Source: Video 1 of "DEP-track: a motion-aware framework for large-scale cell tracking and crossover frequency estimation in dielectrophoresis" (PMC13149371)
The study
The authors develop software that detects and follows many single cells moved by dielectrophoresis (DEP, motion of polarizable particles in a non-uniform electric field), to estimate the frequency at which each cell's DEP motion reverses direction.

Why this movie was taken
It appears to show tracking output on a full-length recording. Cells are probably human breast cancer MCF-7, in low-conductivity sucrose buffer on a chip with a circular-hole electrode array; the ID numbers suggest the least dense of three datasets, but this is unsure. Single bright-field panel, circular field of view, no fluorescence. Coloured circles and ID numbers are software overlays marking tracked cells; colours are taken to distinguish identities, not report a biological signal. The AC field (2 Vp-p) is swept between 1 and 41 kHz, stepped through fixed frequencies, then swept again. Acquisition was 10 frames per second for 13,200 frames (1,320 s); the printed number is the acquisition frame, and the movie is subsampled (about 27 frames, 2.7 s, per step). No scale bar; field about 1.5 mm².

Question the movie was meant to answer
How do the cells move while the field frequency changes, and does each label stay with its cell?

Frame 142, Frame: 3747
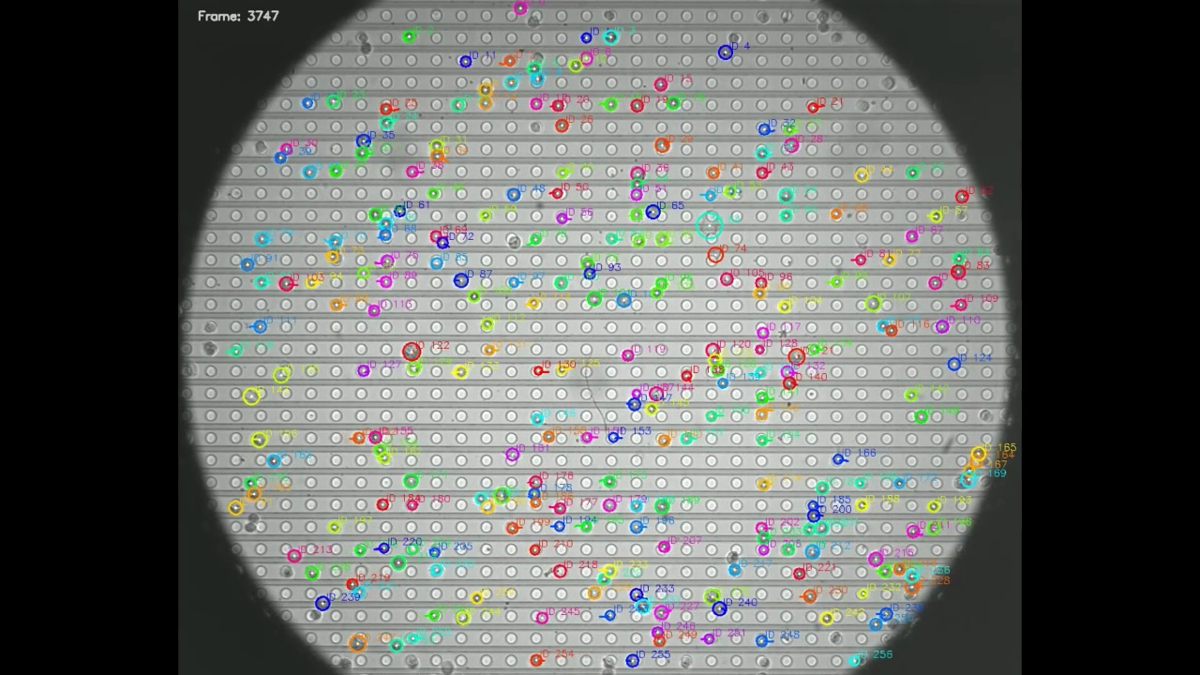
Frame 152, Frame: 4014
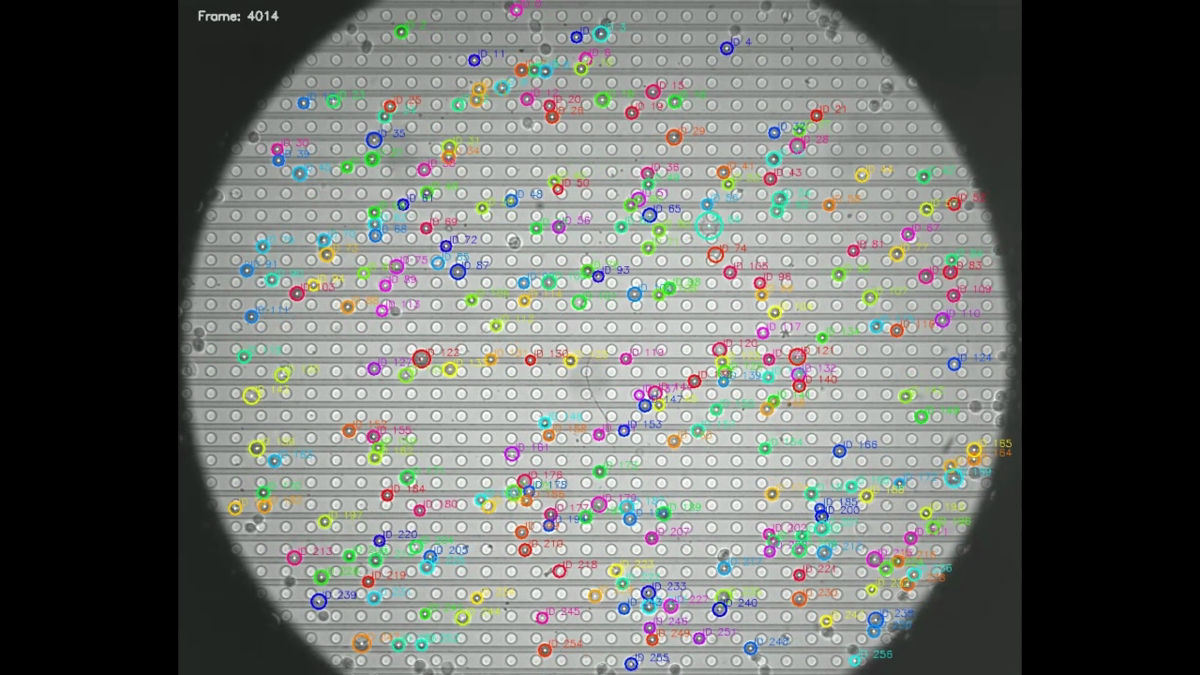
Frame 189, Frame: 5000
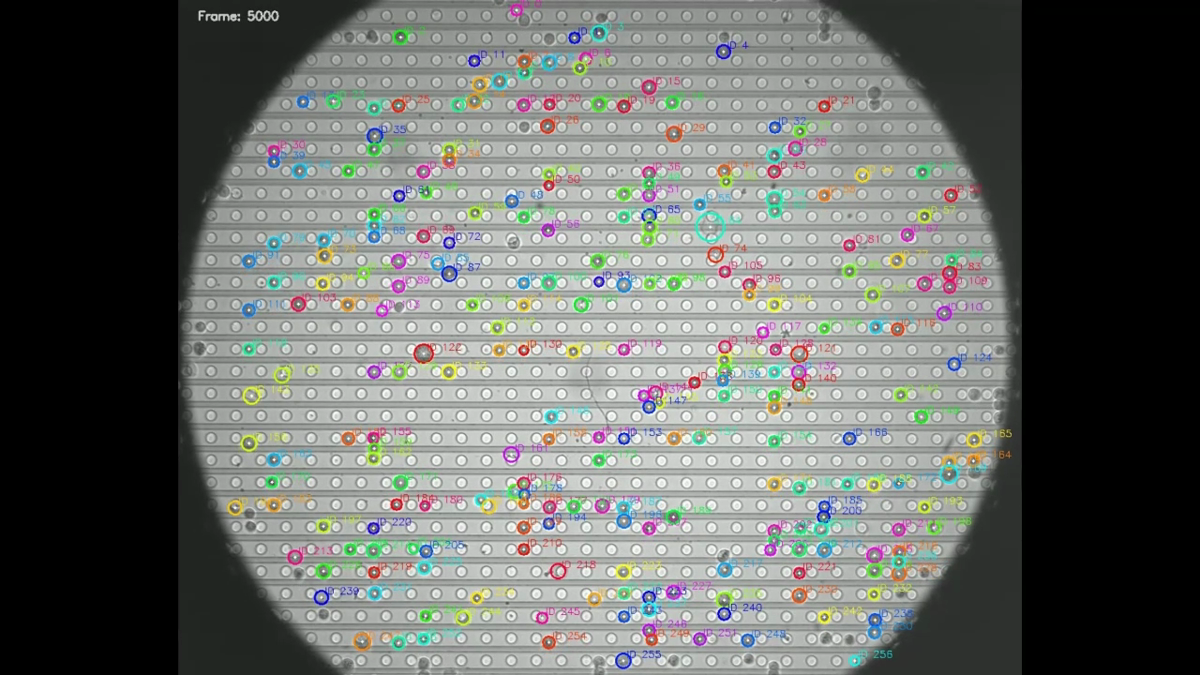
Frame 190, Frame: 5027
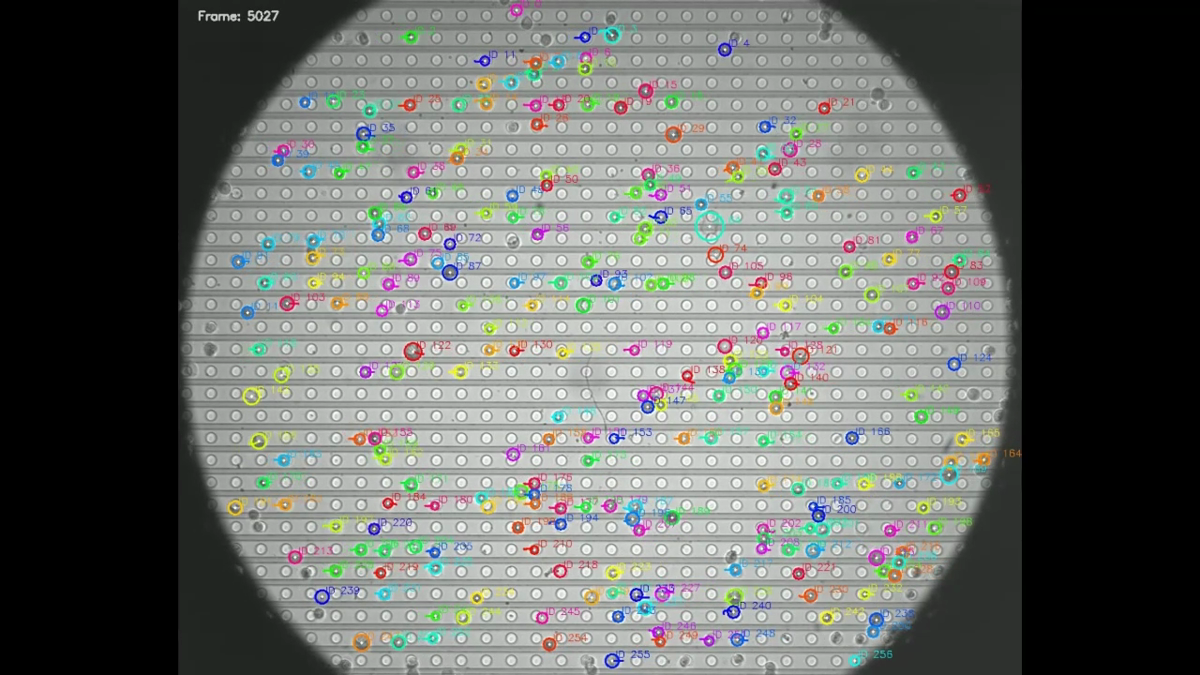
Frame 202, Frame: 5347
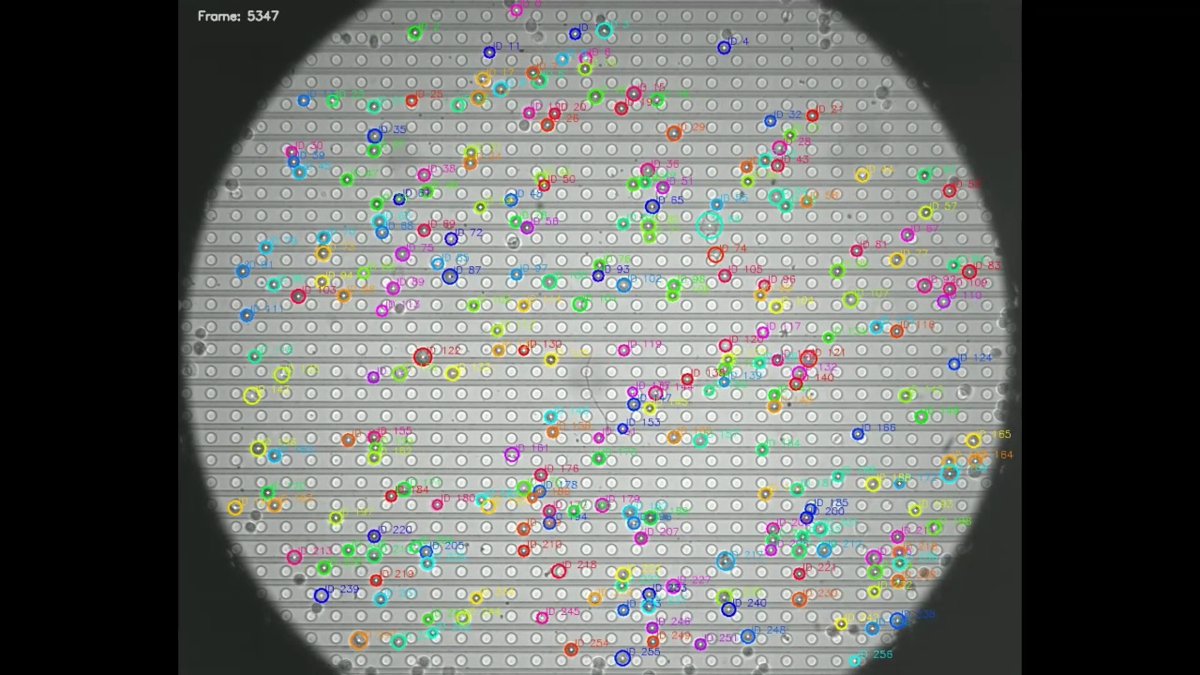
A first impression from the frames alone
Bright-centred cells abruptly turn evenly grey on entering a hole. Seen: three cells lose their bright refracting centre within about 2.7 s of reaching strong field, after which their labels fail. Established: loss of membrane integrity reduces cell refractility, and fields can raise transmembrane voltage enough to permeabilise cells, especially at low frequency. Inference: the drive may permeabilise a minority, selectively removing them from the tracked set. Focus change when a cell is pulled vertically at a hole is a real alternative, but ID 113's body remains grey long after leaving the hole, which weakens a transient focus effect.

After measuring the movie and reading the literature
The bright cell centre is a drawn dot
Three cells that seemed to turn abruptly grey had only lost a white dot that the tracking software appears to draw at the middle of each label, so this sign gives no evidence that the electric field damaged them.

The first reader saw three cells lose a bright refracting centre on snapping to electrode holes and suggested that the field had permeabilised them. What could not be tested comes first: no dye, focus stack, voltage change, unannotated recording or drawing code is available. Membrane state is therefore untested, and that the bright centre is drawn is inferred from pixels.

All three tracking failures are real. The label of ID 113 leaves its cell between file frames 143 and 144, ID 256's between 141 and 142, and ID 58's between 384 and 385; a plain grey cell is seen nearby. In none of the three does the evidence support a change in the cell. In 3 of 3, the white point stays inside the stranded ring, with median peaks of 245, 242 and 251. At the one site with a colour-free baseline, ID 58, the stranded point never falls below 229 in 37 frames, whereas the same patch never exceeded 194 in 41 earlier frames. No such baseline could be obtained at the other two sites.

Across 33 frames the point is at 8,076 of 8,338 label centres and 4 of 492 detections of unlabelled grey cells. These are repeated views of the same cells. The 262 low label centres count against a perfect rule. A small shift rescued only 5; in the sample viewed, most retain a paler point under neighbouring rings and text, judged by eye. The four bright unlabelled cells show rim or hole light rather than a central point. ID 58's stranded point later lies off-centre on a grey cell, and the paper's raw crops show grey, textured cells in both traps.

A cell thus 'turns grey' when its drawing leaves it. Persistence of grey, which was offered against a focus effect, is what a lost label predicts. One released cell, formerly ID 113, keeps shifting between trap and hole at later switches; this suggests but does not prove an intact membrane, and the other two were not followed clearly. Why the labels failed was not tested, although the paper notes poor contrast in holes.

The nearest opened work, PMC11118139, describes MCF-7 rupture under rising voltage as brightening to a transparent shape, opposite to greying. Subtle poration remains possible but has no evidence here. Real rim and texture changes in holes exist. The source paper does not report grey conversion, and no second movie was available. What remains is an overlay artefact, and a caution against judging refractility from this annotated video.

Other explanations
1. Field permeabilises a minority of cells and greys them: about 1%. For: holes are high-field sites. Against: the proposed sign stays with the label in 3 of 3; plain grey is normal in raw crops; MCF-7 rupture is reported as a shift to a transparent, brighter cell under a 2 to 10 Vp-p ramp at 41 kHz, the opposite sign. That study used constant frequency and other electrodes, so it does not exclude subtle pores at 1-41 kHz. Direct test (dye) not possible.
2. Focus or height change at a hole: about 1% as cause of the lost point. Real rim and texture changes in holes are visible, but cannot leave a bright point on bare chip.
3. Exchange for another, already grey cell: unlabelled grey cells are present from frame 1, and ID 256's site is crowded, so exchange is not excluded there; it would still not be a conversion. About 1%.
4. Display or brightness change: global mean stays about 177-179; not the cause.

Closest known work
Nearest opened: PMC11118139 (shares authors). Same: MCF-7, similar sucrose buffer, 1-41 kHz crossover sweep, abrupt optical change used as a rupture sign. Differs: interdigitated electrodes, 2 to 10 Vp-p ramp at 41 kHz, and the change is brightening to a transparent shape, not greying. Left as new: nothing biological; only a caution about the overlay.
PMC13149371 (source, opened): same experiment; reports missed low-contrast or dead cells and contrast loss in holes, not the dot or grey conversion.
PMC6952456 (not opened, search opening only): frequency dependence of electrical stress on cells.
PMC5991112 (not opened, search opening only): DEP reversals under frequency-modulated drive.

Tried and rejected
Clean baselines: a strict colour-free test gave 41 frames for ID 58 but 0 for IDs 113 and 256, which withdraws my earlier description of the 113 baseline as clean. A 4 px search around 262 low label centres rescued only 5, so position error was rejected as their cause. Body grey before and after loss: profiles taken but colour bleed contaminates the before values, so no claim. Continued movement was viewed, not tracked: ID 113's cell is clear, ID 256's is lost in a crowd after release, and ID 58's was not followed for this purpose. Ghost labels were not counted over the whole movie. A literature search on overlay misreading found nothing relevant.

